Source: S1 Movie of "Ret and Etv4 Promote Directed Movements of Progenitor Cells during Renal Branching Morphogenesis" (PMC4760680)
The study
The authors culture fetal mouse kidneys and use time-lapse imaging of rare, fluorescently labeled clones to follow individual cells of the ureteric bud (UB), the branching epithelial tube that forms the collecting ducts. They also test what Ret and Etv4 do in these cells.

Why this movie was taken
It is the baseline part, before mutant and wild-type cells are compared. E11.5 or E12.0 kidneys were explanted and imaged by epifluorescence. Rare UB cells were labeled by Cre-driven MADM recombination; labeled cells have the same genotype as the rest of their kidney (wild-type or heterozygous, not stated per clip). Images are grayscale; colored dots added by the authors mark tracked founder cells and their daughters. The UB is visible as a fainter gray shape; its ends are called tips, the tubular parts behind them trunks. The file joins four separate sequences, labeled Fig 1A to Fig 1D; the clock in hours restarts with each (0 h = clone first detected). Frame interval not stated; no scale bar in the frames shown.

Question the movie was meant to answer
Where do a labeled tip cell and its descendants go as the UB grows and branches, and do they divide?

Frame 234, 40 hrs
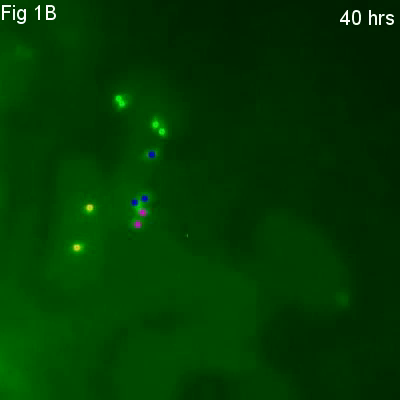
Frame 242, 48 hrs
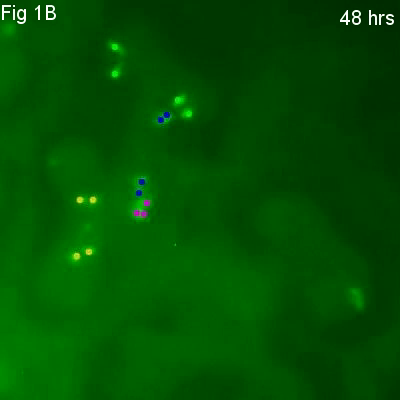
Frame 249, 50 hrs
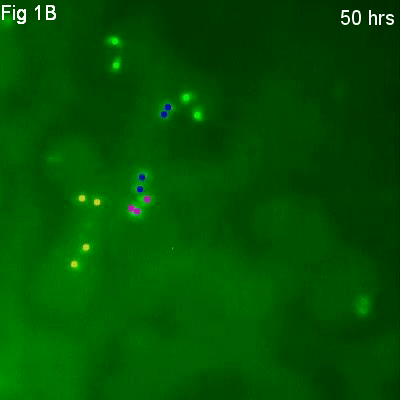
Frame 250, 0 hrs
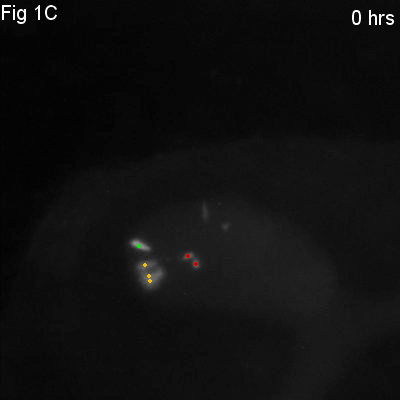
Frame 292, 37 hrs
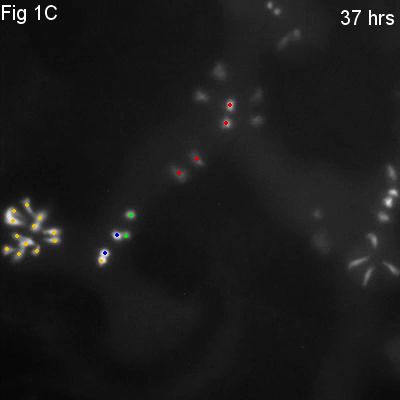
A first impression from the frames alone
A two-by-two block of trunk cells becomes a single file, interleaving two lineages. Seen: at 21 h two sister pairs lie side by side as a compact block. By 31-37 h the same four cells, with no division, form a file along the trunk, and members of the two lineages alternate; one also ends up next to the trailing cluster descendant. Inference: this looks like convergent-extension-type intercalation in trunk newly left by the tip. It qualifies the Summary's suggestion that trunk permits less neighbour exchange: exchange may be modest between side-by-side sisters yet strongly directed along the axis. Established: convergent extension is known in later collecting duct; whether it operates this early and this close to the tip is the open point.

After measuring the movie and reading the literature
Trunk cell clusters stretch into a line
As a young kidney tube gets longer and thinner, two of two tracked groups of four trunk cells in one cultured kidney stretch out along it, which the source paper already reports as an apparent example of convergent extension.

What is missing comes first: whether cells exchange neighbours cannot be tested here, because the movie is a projected widefield view without membrane label. The finding is also already printed in the source paper.

In the Fig 1C kidney, two of two tracked four-cell groups left behind by an advancing tip lengthen along the new trunk. The green/blue quartet is complete at 20 h (frame 275; frame 272 has only two of its cells) and does not divide again up to 39 h. Its spread goes from 7.2 by 5.6 px at 21 h to 13.9 by 1.6 px at 28 h and 19.1 by 4.3 px at 39 h. The red group goes from 11.0 by 5.2 px at 20 h to 25.3 by 2.6 px at 28 h and 44.1 by 4.8 px at 39 h. The trunk between them lengthens from 57 to 134 px and narrows from about 64 to about 50 px by 27 h.

Several measurements limit this. After about 28 h both groups extend without further convergence, and their short axes grow again. Red shows no net narrowing from 21 h, and any aspect-ratio figure depends on the start frame. Later stretch may be growth. Two grey pairs at the branch point do not line up. In a second kidney (Fig 1B) a quartet lengthens between 25 and 35 h, but the cells remaining in that trunk then hardly change shape as a group. Of three other movies opened, none offers a tracked wild-type trunk quartet; one green pair in Fig 6G turns along the trunk.

Two parts of the reader's account do not stand. The clean file exists only around 27-28 h; later the middle blue and green cells are side by side. The lineages do not end up alternating: the measured order is blue, blue, green, green, with the middle nearly tied, and fluorescence merges at the crossings leave their identities open.

The most likely reading is convergent-extension-type rearrangement between about 20 and 28 h, with intercalation of unlabelled neighbours inferred rather than seen; projection and axial growth remain possible. The Fig 1C legend says the same: clusters change 'from a staggered to a linear arrangement, an apparent example of convergent extension' as the trunk elongates and narrows, 18-28 h. Figs 6 and 7 and S2 and S4 Figs add no measurement of it. The nearest other opened paper, a 2025 preprint, shows rosette-based intercalation and trunk narrowing in 3D. Only local numbers are left as new.

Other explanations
1) Projection: cells on different walls or sloping faces seem to align as the tube turns or narrows. About 15% as main cause. For: one view, middle pair overlaps. Against: axial lengthening of both groups and of the distance between them does not follow from overlap alone. No 3D test is possible.
2) Axial growth (divisions of unlabelled neighbours) spreads the labelled cells without directed exchange. About 20% as main cause, and likely contributes, above all after 28 h. For: segment length x2.35 with width x0.75 means net growth in projected area of about 1.75-fold; extension continues without convergence after 28 h. Against: width and the green/blue short axis fall between 21 and 28 h.
3) Dot identity swap between the middle green and blue cells: possible; affects lineage order only, not the lining-up.
4) Alternation of two lineages as an end state: the measured order is blue, blue, green, green, nearly tied in the middle; not supported.

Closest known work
PMC4760680 (source, opened): same clone, same event, same interpretation. Left over: numbers only, and the observation that convergence stops by about 28 h.
PMC12710801 (opened; 2025 preprint): nearest other paper. 3D live imaging of mouse ureteric bud with membrane label; about 50% trunk narrowing, rosette-based intercalation in early tubule elongation, reduced without alpha-parvin. Same process with the evidence missing here; differs in not following MADM clones.
PMC4167614 (Lienkamp 2012; tried, not available): title in a check's reference list states rosette-based convergent extension in vertebrate kidney tubules.
PMC3926506 (tried, not available): the id stands beside a Dev Cell 2013 reference; not read.
PMC4251826 (not opened; abstract): fly renal tubule elongates by polarised intercalation.

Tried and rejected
Alternation tested by projecting dots on the local trunk axis: not supported. Earlier claim that quartet and trunk aspect changes match (3.4 against 3.1): withdrawn, since it depends on the start frame. Earlier reading that the Fig 1B trunk group simply stays compact: narrowed, since that quartet lengthens from 25 to 35 h before the remaining trunk cells stay compact. Fig 1A: magenta trunk cells begin as one pair and divide, so they give no division-free quartet. Halo brightness to settle dot identity: not decisive. Intensity profiles contaminated by labelled cells in frames 281-285; clipped width used. First script failed on a missing module.

